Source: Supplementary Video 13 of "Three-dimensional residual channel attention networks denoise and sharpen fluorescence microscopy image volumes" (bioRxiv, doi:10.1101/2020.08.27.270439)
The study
The authors train a neural network (RCAN, residual channel attention network) to restore 3D fluorescence microscopy volumes and test it on several microscopes, labels and cell types.

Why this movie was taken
It tests the network on living cells of a type it was not trained on. Training used microtubule images from fixed, immunostained, physically expanded U2OS cells. Here a live Jurkat T cell transiently expresses EMTB-3XGFP, which labels microtubule filaments. Cells settle on glass coated with anti-CD3 antibody, which mimics an antigen-presenting cell and activates the T cell. Volumes were taken by instant structured illumination microscopy (iSIM) every 12.3 s; the printed clock runs 0.0 to 418.2 s. Left: deconvolved iSIM, the network's input. Right: RCAN output computed from that input, not a separate recording. Both are lateral maximum intensity projections of the same small region. One GFP channel is shown in the ImageJ 'FIRE' color map (black/blue dim, red to yellow/white bright), used so that dim signal near the cell boundary can be seen. Scale bar 1 µm.

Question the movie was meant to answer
How does the microtubule label look and change over time in this region after the cell meets the activating surface, and how do the two panels compare?

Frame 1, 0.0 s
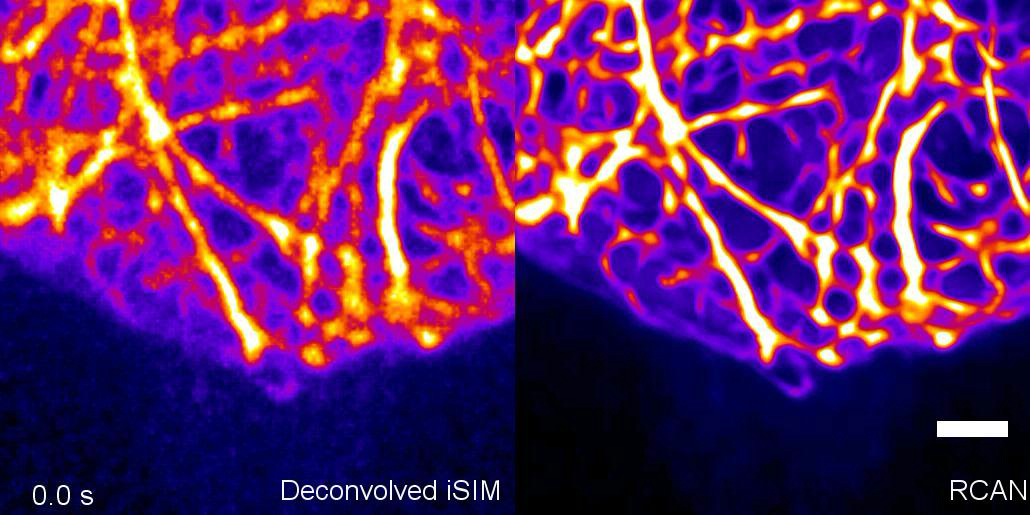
The Jurkat T cell has only begun to settle, and its microtubules form an interphase network lining a still rounded body. A side view of this same cell (companion movie) shows the widest part several micrometres above the anti-CD3 glass, overhanging a foot at most about half as wide. The margin seen here is therefore mostly the cell's flank, not its contact edge. EMTB-3XGFP binds along the microtubule lattice, so bright tracks mark single filaments or bundles, while the dim haze is probably unbound probe in the cytoplasm. In T cells generally, receptor engagement drives actin-based spreading, and dynein pulls the centrosome toward the contact (PMC7817182), which positions vesicles for delivery there.

At this moment several thick tracks, probably bundles, meet at an intense node about 3 µm inside the margin. It may be an organizing centre, or filaments at different heights overlapping in the projection. Two tracks run from it toward the margin, and a curved one lies nearby. A small, dim loop extends past the margin, inside a wider patch of faint haze more than 3 µm across. The haze reaches beyond the loop, so the loop is probably a bent microtubule inside a bulge of the flank, such as a bleb or ruffle, rather than the cell's outer edge.

Round, probe-poor spaces near the edge could be vesicles or gaps in the mesh. RCAN sharpens their rims and joins grainy input signal into continuous filaments, so the faintest links need support from the input.

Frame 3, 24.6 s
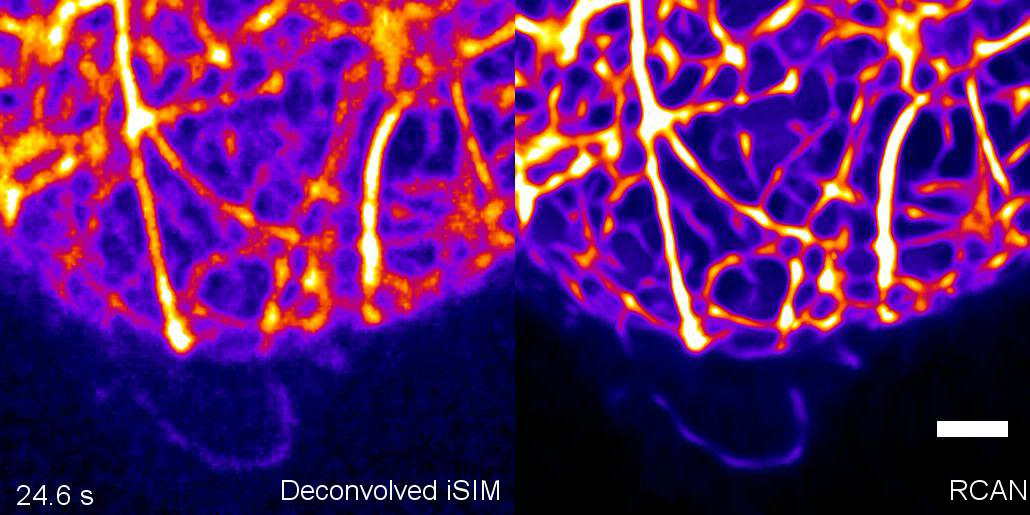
The T cell's dim loop grows out into the bulge on its flank while the microtubules behind it rearrange. The loop advances at each step, about 1 µm in 24.6 s, and broadens to about 2 µm across. In the side view of the same cell it stands roughly 5.5 to 7.5 µm above the anti-CD3 glass, so it is not a lamella spreading on the activating surface. At 12.3 s faint EMTB-3XGFP haze extends well beyond the loop on every side, so the loop then lies inside a protrusion that was already there. A microtubule that keeps growing or sliding while its ends stay held would bow out this way, although a labelled membrane fold remains possible. Both panels show the loop, so RCAN did not invent it, but RCAN largely removes the haze around it.

The long track swings sideways about the node, its outer end sliding roughly 1 µm along the margin. The node itself shifts far less, so whole-cell drift cannot explain the swing; motor pulling, cortical flow or turning of the rounded flank could. The bright bundles stay behind the bulge.

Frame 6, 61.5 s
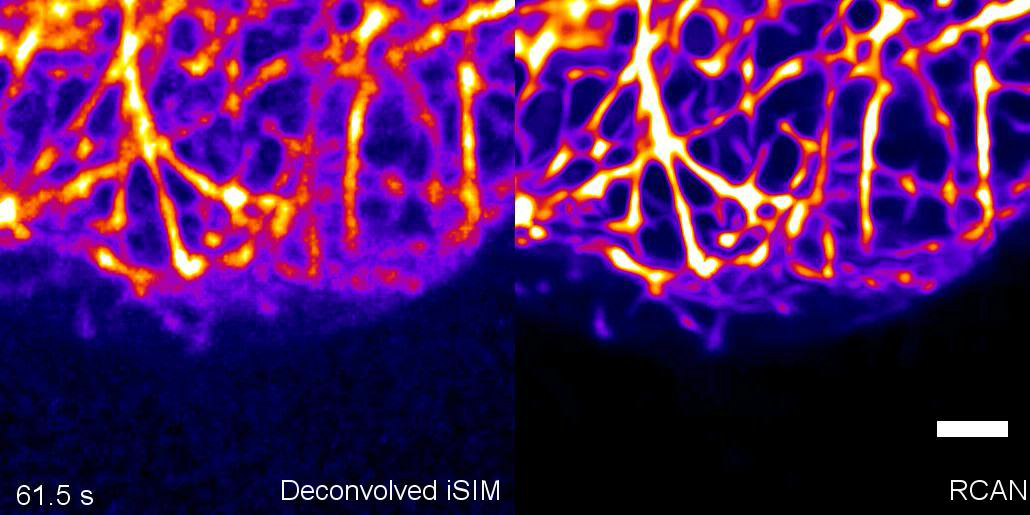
The T cell's flank bulge collapses, and the bright microtubule bundles draw inward with the flank, while the foot beneath spreads. At 36.9 s the faint loop has widened and slipped inward, and haze now fills it with little left outside, so the protrusion has shrunk onto the loop. By 49.2 s one thin spike remains, and by 61.5 s only short dim stubs. Both panels agree. Cortical contraction could empty a bleb or ruffle this way and push a bent microtubule back. The margin behind it moves in by about 0.6 µm. In the side view of the same cell, the microtubule-rich foot on the glass meanwhile widens from about 7 to 9 µm, so this is not a retreat of the contact.

The long track shortens from about 3 to 1.7 µm, mostly after 36.9 s. Its outer end moves roughly 1 µm inward while the node shifts slightly outward, so simple drift cannot account for it. Tilting along the curved flank, buckling or depolymerisation could. Fine filaments now run parallel to the margin beyond its end, which could reflect inward flow, although actin is unlabelled.

The input bundles and background dim together at 61.5 s while many RCAN tracks stay saturated, so brightness should not be read as filament number.

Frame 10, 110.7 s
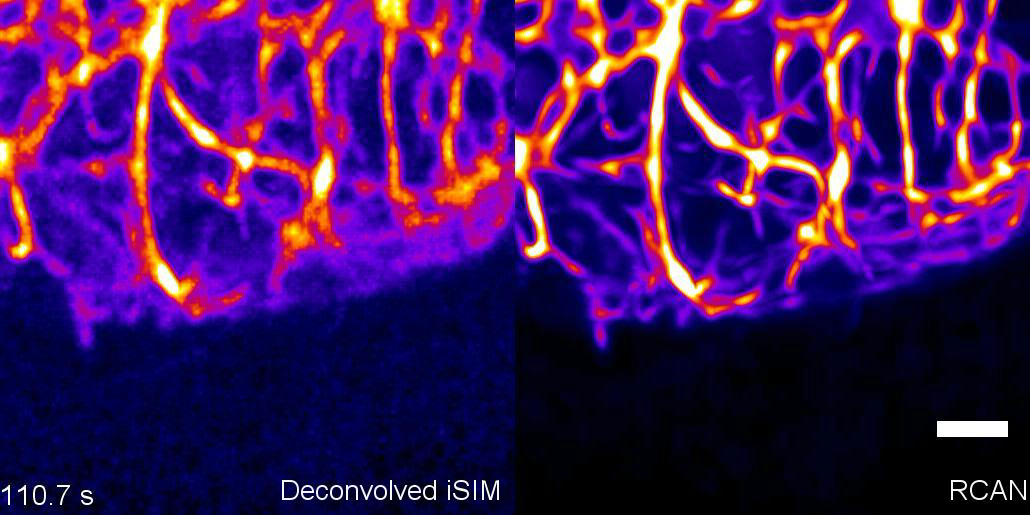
The T cell keeps its projected margin in place while its foot spreads beneath it and the microtubules open into a longer, sparser fan. In the side view of the same cell the microtubule-rich foot widens from about 9 to 11 µm, and a thin, dim EMTB-3XGFP layer already reaches about 3 µm beyond the margin along the glass; that layer is too faint to stand out in this projection. The central node moves about 1 µm inward as the long track's tip moves about 0.5 µm outward, so the distance between them roughly doubles to 3.2 µm, mostly by 86.1 s, then holds. The node may be a sliding junction, or the track may simply lie flatter as the body settles, so its earlier shortening need not mean depolymerisation. A neighbouring strand draws alongside this track, and the gap between them closes by 110.7 s, probably through bundling, though overlap in projection is possible.

Farther along the margin, one radial track's end withdraws about 0.7 µm and meets filaments lying parallel to the edge, which fits inward flow bending microtubules.

Faint filaments lie in the outer fringe at 73.8 s in both panels. One flank retracts in the last step, leaving a thin spike, probably a microtubule tip and less likely a retraction fibre.

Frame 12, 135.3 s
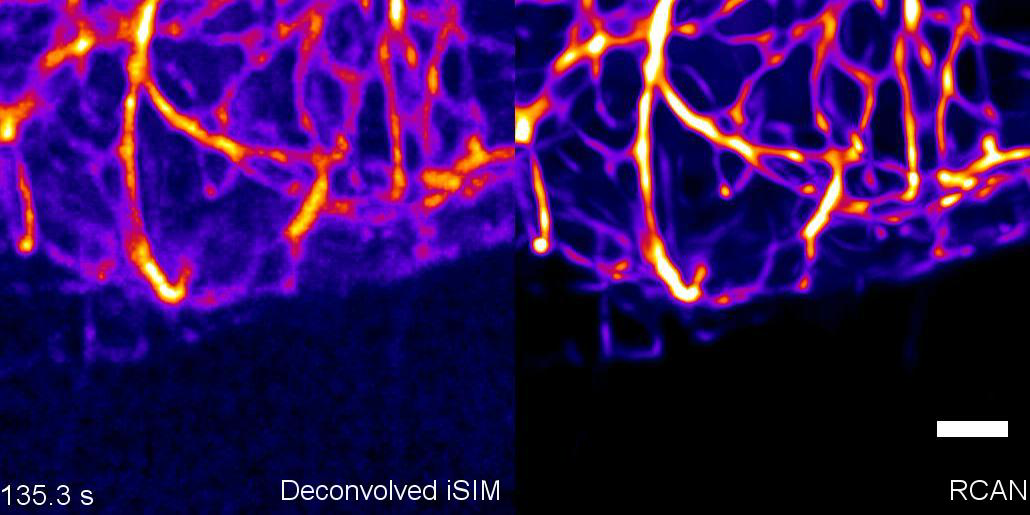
The T cell's outermost filaments reach past the dense network into its thin lamella, while the microtubules behind them change partners. The lone spike persists, lengthens only slightly, and in the last step becomes one side of a faint outline reaching about 0.8 µm past the bright margin; both panels show it. In the side view of the same cell these strands lie within about 2 µm of the glass, inside a dim EMTB-3XGFP layer that extends more than 3 µm further out. They are therefore probably bent microtubules within the lamella rather than its front edge, though filopodia or folds are not excluded. In other Jurkat cells on anti-CD3, microtubules that reach the periphery often keep growing, buckle and form loops (PMC7817182).

The long track's tip stays near the margin but ends in a backward hook, which fits buckling against the cortex. Its curved neighbour straightens and connects more smoothly to the short bundle beyond, while that bundle's radial link inward thins and breaks up. This suggests filaments sliding or separating, although depolymerisation or movement in depth could also explain it.

Farther along, another radial track parts from the edge-parallel bundle by 135.3 s. The fringe also looks sparser, but network and background both dim by about a fifth or more in that last frame, so part of this is overall brightness, not filament loss.

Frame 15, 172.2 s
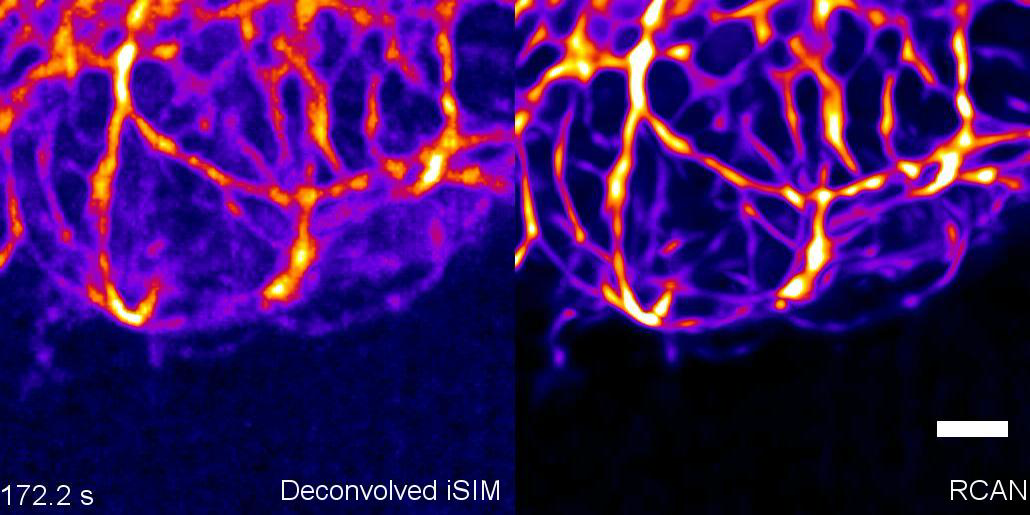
The T cell's microtubule-rich foot spreads outward until it nearly reaches the projected margin, which pushes out a shallow lobe beside the short bundle. A faint, uneven arc appears just past the margin by 147.6 s. By 172.2 s it is a smoother rim about 0.5 µm beyond the old edge, enclosing EMTB-3XGFP haze and fine filaments. In the side view of the same cell the foot's edge on this side advances about 1.6 µm in this interval and the whole foot widens from about 12 to 15 µm, so the overhang largely disappears. Actin-driven spreading would fit, though actin is unlabelled. A thinner labelled layer lies beyond the arc at the glass, so the arc is more likely a microtubule bent along the edge of the thicker body than the cell's outer membrane. The input supports the haze and rim, but many short RCAN filaments inside look only grainy there.

The node, long track and short bundle all shift outward by a few tenths of a micrometre, so part of this is shared movement. The short bundle also lengthens from about 1.1 to 1.5 µm, by growth, sliding or tilting into view. The long track's hook persists, which favours buckling against the cortex.

The earlier boxed outline gives way by 147.6 s to one thin, curved strand low in the lamella, which then mostly withdraws, as a dynamic microtubule would.

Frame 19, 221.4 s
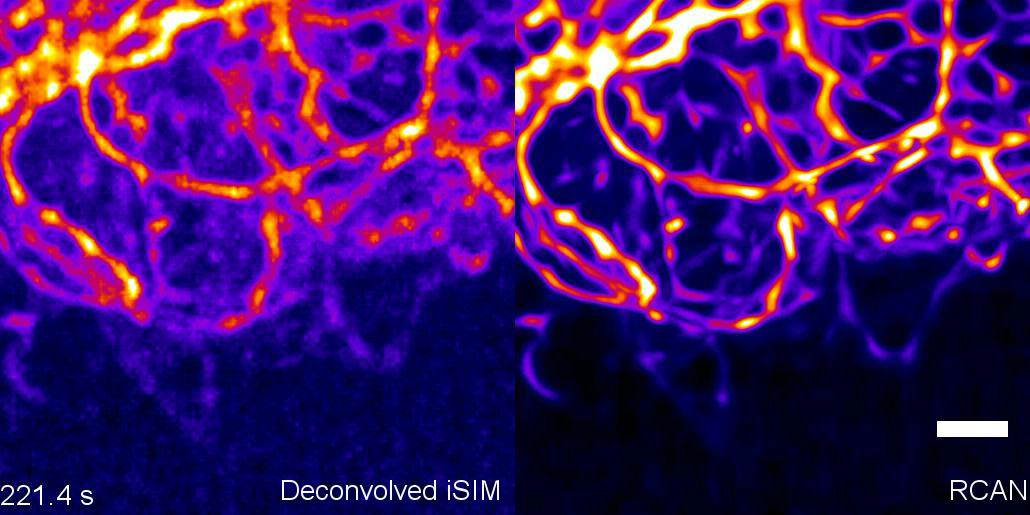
The T cell's long microtubule track comes apart from its neighbours and folds toward the margin as the spread of its foot levels off. Between 184.5 and 196.8 s the long track unzips from the strand beside it, leaving that strand as a smooth arc running to the node. The track's outer end stays near the margin as its inner part swings sideways by about 1 µm, so by 221.4 s it lies beside edge-parallel filaments. Its hook shrinks and is gone by 209.1 s, as expected if parting from the node relieved compression on a buckled end, though depolymerisation could also remove it. The short bundle now bends into the edge filaments, probably by inward flow or sliding.

The filled lobe's edge slips back by about 0.3 to 0.7 µm, mostly by 209.1 s, although in the side view of the same cell the foot stays close to 15.5 µm wide after 184.5 s. The retreat is therefore local. Beyond the lobe, faint loops appear, then pointed outlines about 1.5 µm long, seen in both panels though fainter in the input. They lie mostly within about 2 µm of the glass, and faint label now continues beyond them in the input. They are probably single microtubules looping within the lamella and renewed within one or two steps; narrow actin protrusions cannot be excluded.

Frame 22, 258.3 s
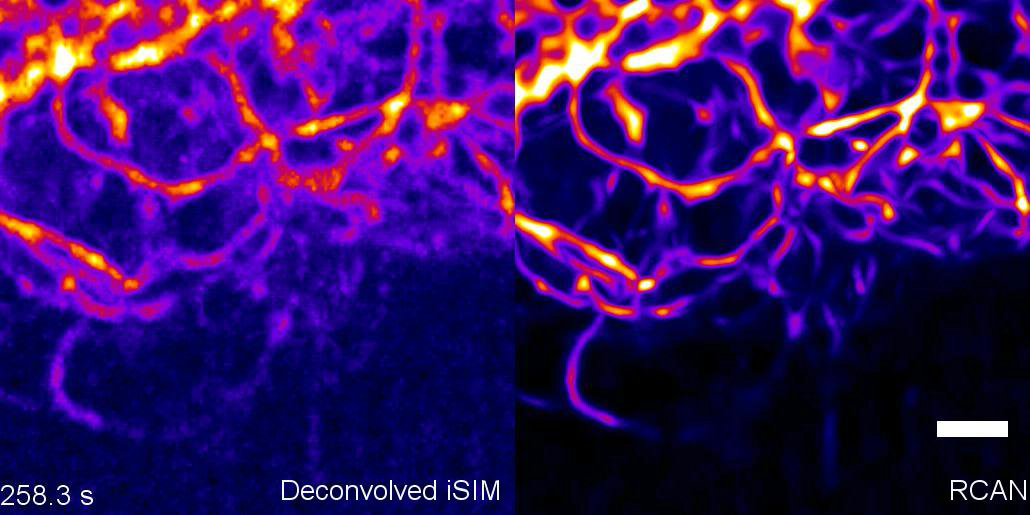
The T cell now has what is probably a real microtubule curled inside its lamella, beyond the dense network. A hook past the bright margin shifts sideways by roughly 0.5 µm, brightens, and lengthens from about 1 to 2.3 µm, mostly after 233.7 s. In the side view of the same cell it slopes down from about 2.3 to 1 µm above the glass, along the flared skirt of the body, with dim EMTB-3XGFP layer continuing outside it. Growth or sliding against an obstacle that bends its tip would fit. In a second Jurkat cell imaged the same way, similar hooks and loops lie well inside the outer edge of a broad, evenly labelled lamella. By 258.3 s RCAN joins the hook to the edge-parallel bundle, and the input supports most of this path. The input also hints at a wider dim loop continuing from the hook, which RCAN largely suppresses.

Behind it, the short bundle folds from radial to edge-parallel by 246.0 s and draws about 0.9 µm inward, then looks thinner and dimmer; inward flow with filament loss or separation is likely. The long track loses its visible link toward the node by 233.7 s and lies flatter, while the smooth arc persists. The pointed outlines give way to brief strands and haze, then small remnants.

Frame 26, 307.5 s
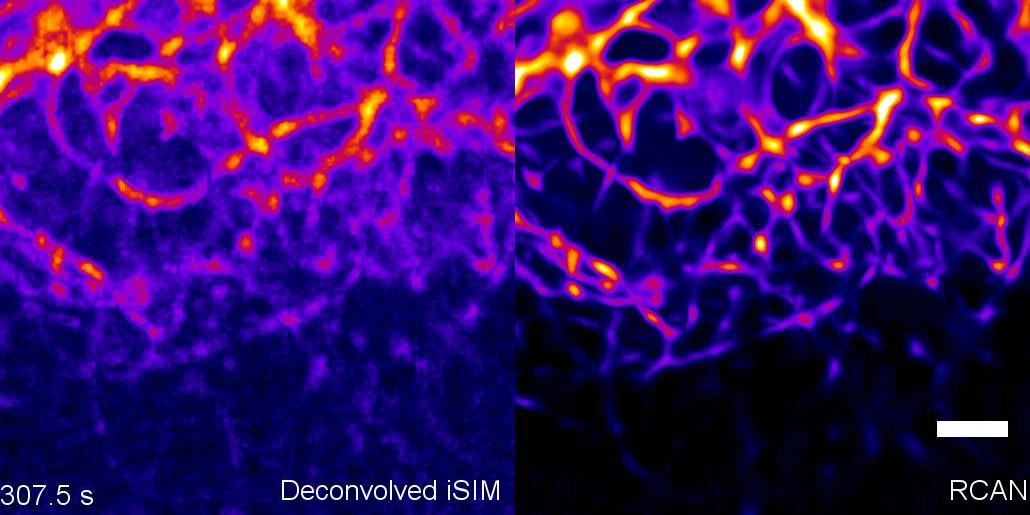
The T cell's curled microtubule opens into a wide loop in the lamella, slips partway back, and more filaments and haze then gather behind it. By 270.6 s the hook is one side of a dim, nearly continuous loop about 2.9 µm wide that reaches 1.9 µm beyond the edge bundle. Faint EMTB-3XGFP label lies outside the loop almost as strongly as inside, and the side view of the same cell shows a thin labelled layer continuing past it along the glass. The loop is therefore probably one or more bent microtubules, not the cell's front, though a membrane fold is not excluded. It flattens inward by roughly 0.7 µm at 282.9 s; haze and fine filaments then fill up to it, so the densely labelled zone reaches about 0.8 µm further out. Inward flow could carry the loop back, with other microtubules entering behind it.

From 295.2 s, a filament from the edge bundle points into the filled area, by growth or sliding, while the bundle splays and dims. Farther in, the smooth arc's limb toward the node thins at 270.6 s but stays traceable in both panels, and by 307.5 s the radial strand beside it is reduced to bright spots, through breakage or tilting in depth. RCAN weakens the loop and the later faint outer strands; its filaments in the haze follow input ridges overall, but the faintest cannot be checked.

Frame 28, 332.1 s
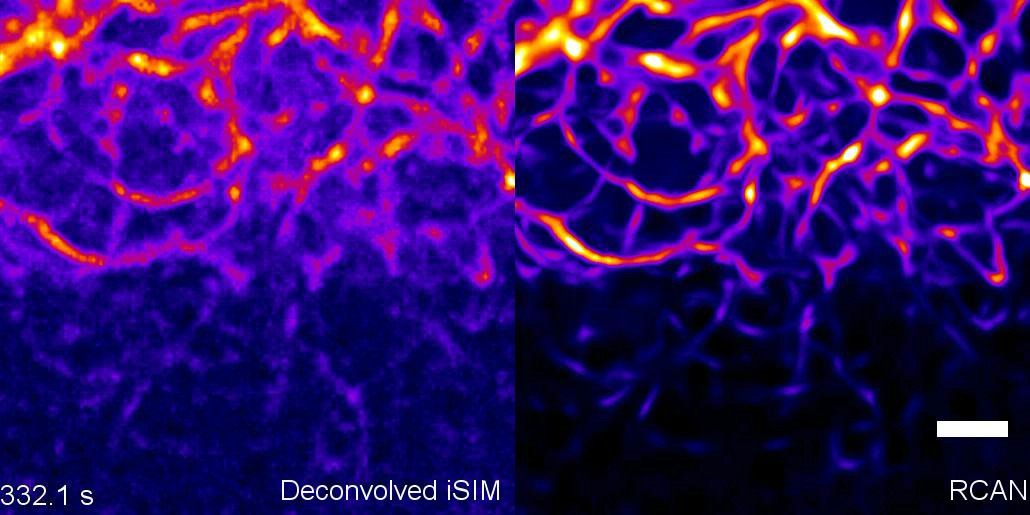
The T cell draws back the dense zone it had just filled while its lamella stays, and its splayed microtubules gather into one edge-parallel cable. By 319.8 s the dense EMTB-3XGFP haze has retreated about 1 µm, and the filament pointing into that area is no longer there. The thin layer along the glass does not follow: in the side view of the same cell its label beyond the margin is as strong as before or stronger, while the microtubule-rich foot pulls in by only about 0.7 µm on this side. The retreat is thus of the microtubules and thicker cytoplasm, not of the whole spread cell. The edge filaments first converge, then by 332.1 s form a brighter, smooth arc about 3 µm long just behind the dense margin. Actomyosin contraction with inward flow could sweep them together, although loss of outer filaments may contribute. The arc farther in barely moves, so drift of the whole cell is unlikely.

Deeper in, a junction loses its long sideways link and keeps a stronger inward one, while a strand nearby now reaches the edge cable; sliding or depth changes could explain this.

Past the dense margin, faint strands reach about 2.5 µm out by 332.1 s, mostly low over the glass. The input supports the main ones, which are probably microtubules spread through the lamella, but RCAN breaks them into fragments.

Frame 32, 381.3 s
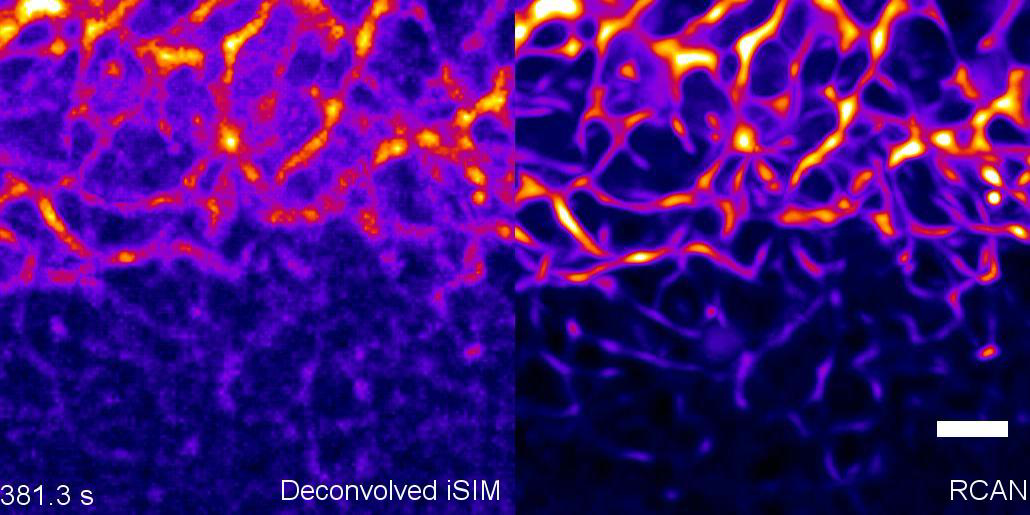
The T cell's edge cable separates into two limbs, and the dense label beside it thins, while faint label keeps building up in the lamella beyond. A Y-shaped fork is clear by 356.7 s. One limb stays edge-parallel; the other steepens until its inner end meets the arc behind it at 381.3 s. The single cable of the last note therefore held at least two filaments or bundles. Sliding apart under uneven pulling would fit better than growth alone.

Next to the cable, the dense EMTB-3XGFP haze withdraws about 0.7 µm, leaving a short edge-parallel bundle at the new boundary. In the side view of the same cell the foot's outer edge on this side does not retreat, and the thin layer beyond grows brighter relative to the body, so this is a local rearrangement rather than loss of contact. A radial track lengthens toward the margin by 356.7 s, then shortens, while its node shifts sideways about 0.4 µm. Inward flow could push it back; depolymerisation or tilting is possible. The strand joining the cable to the deeper network is lost by 369.0 s.

Outer strands, probably lamellar microtubules, keep replacing one another, including a short one clear in both panels at 369.0 s and gone by 381.3 s. The input is grainier at the end, so several oblique RCAN strands and a diffuse patch there are poorly supported.

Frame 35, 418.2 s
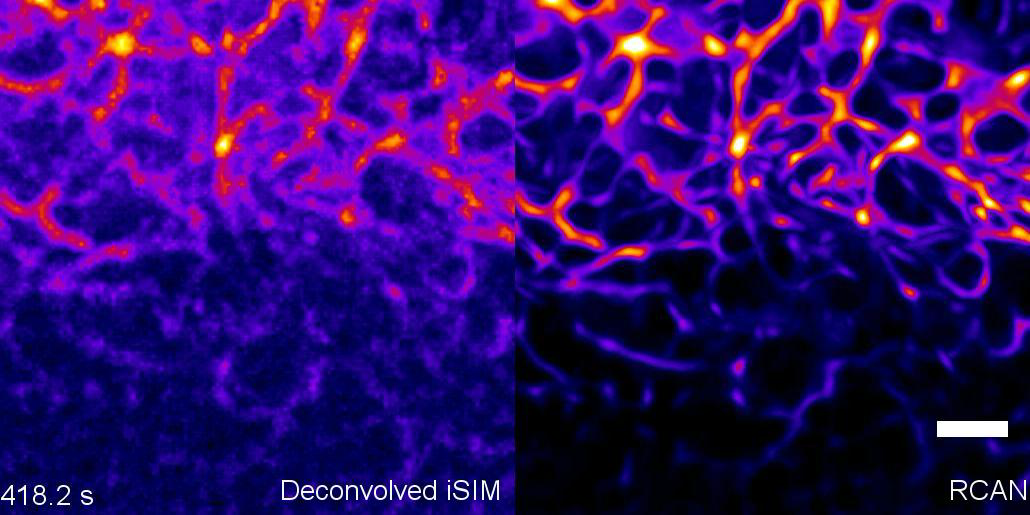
The T cell dismantles the arc and short bundle behind its dense margin while holding that margin roughly in place. The short edge-parallel bundle splits into weaker pieces by 393.6 s, and the arc is lost by 405.9 s. The steep limb it joined persists, and the outer cable shortens and dims. The node barely moves and keeps a straight inward track, so whole-cell drift cannot explain these losses; filaments probably depolymerise, slide apart or tilt in depth. A probe-poor space about 1 µm wide opens nearby, as a mesh gap or vesicle.

About 2 µm beyond the dense margin, two strands stay near their earlier positions and look like sides of one rounded outline by 418.2 s. Faint EMTB-3XGFP label surrounds the outline on both sides, and the side view of the same cell shows a thin labelled skirt along the glass running past it, so it is probably a microtubule loop within the lamella rather than a membrane rim. The last note's constant replacement therefore does not apply to this pair. RCAN reduces the outline to beads and a kinked strand, but both panels support a small hook curling at the margin.

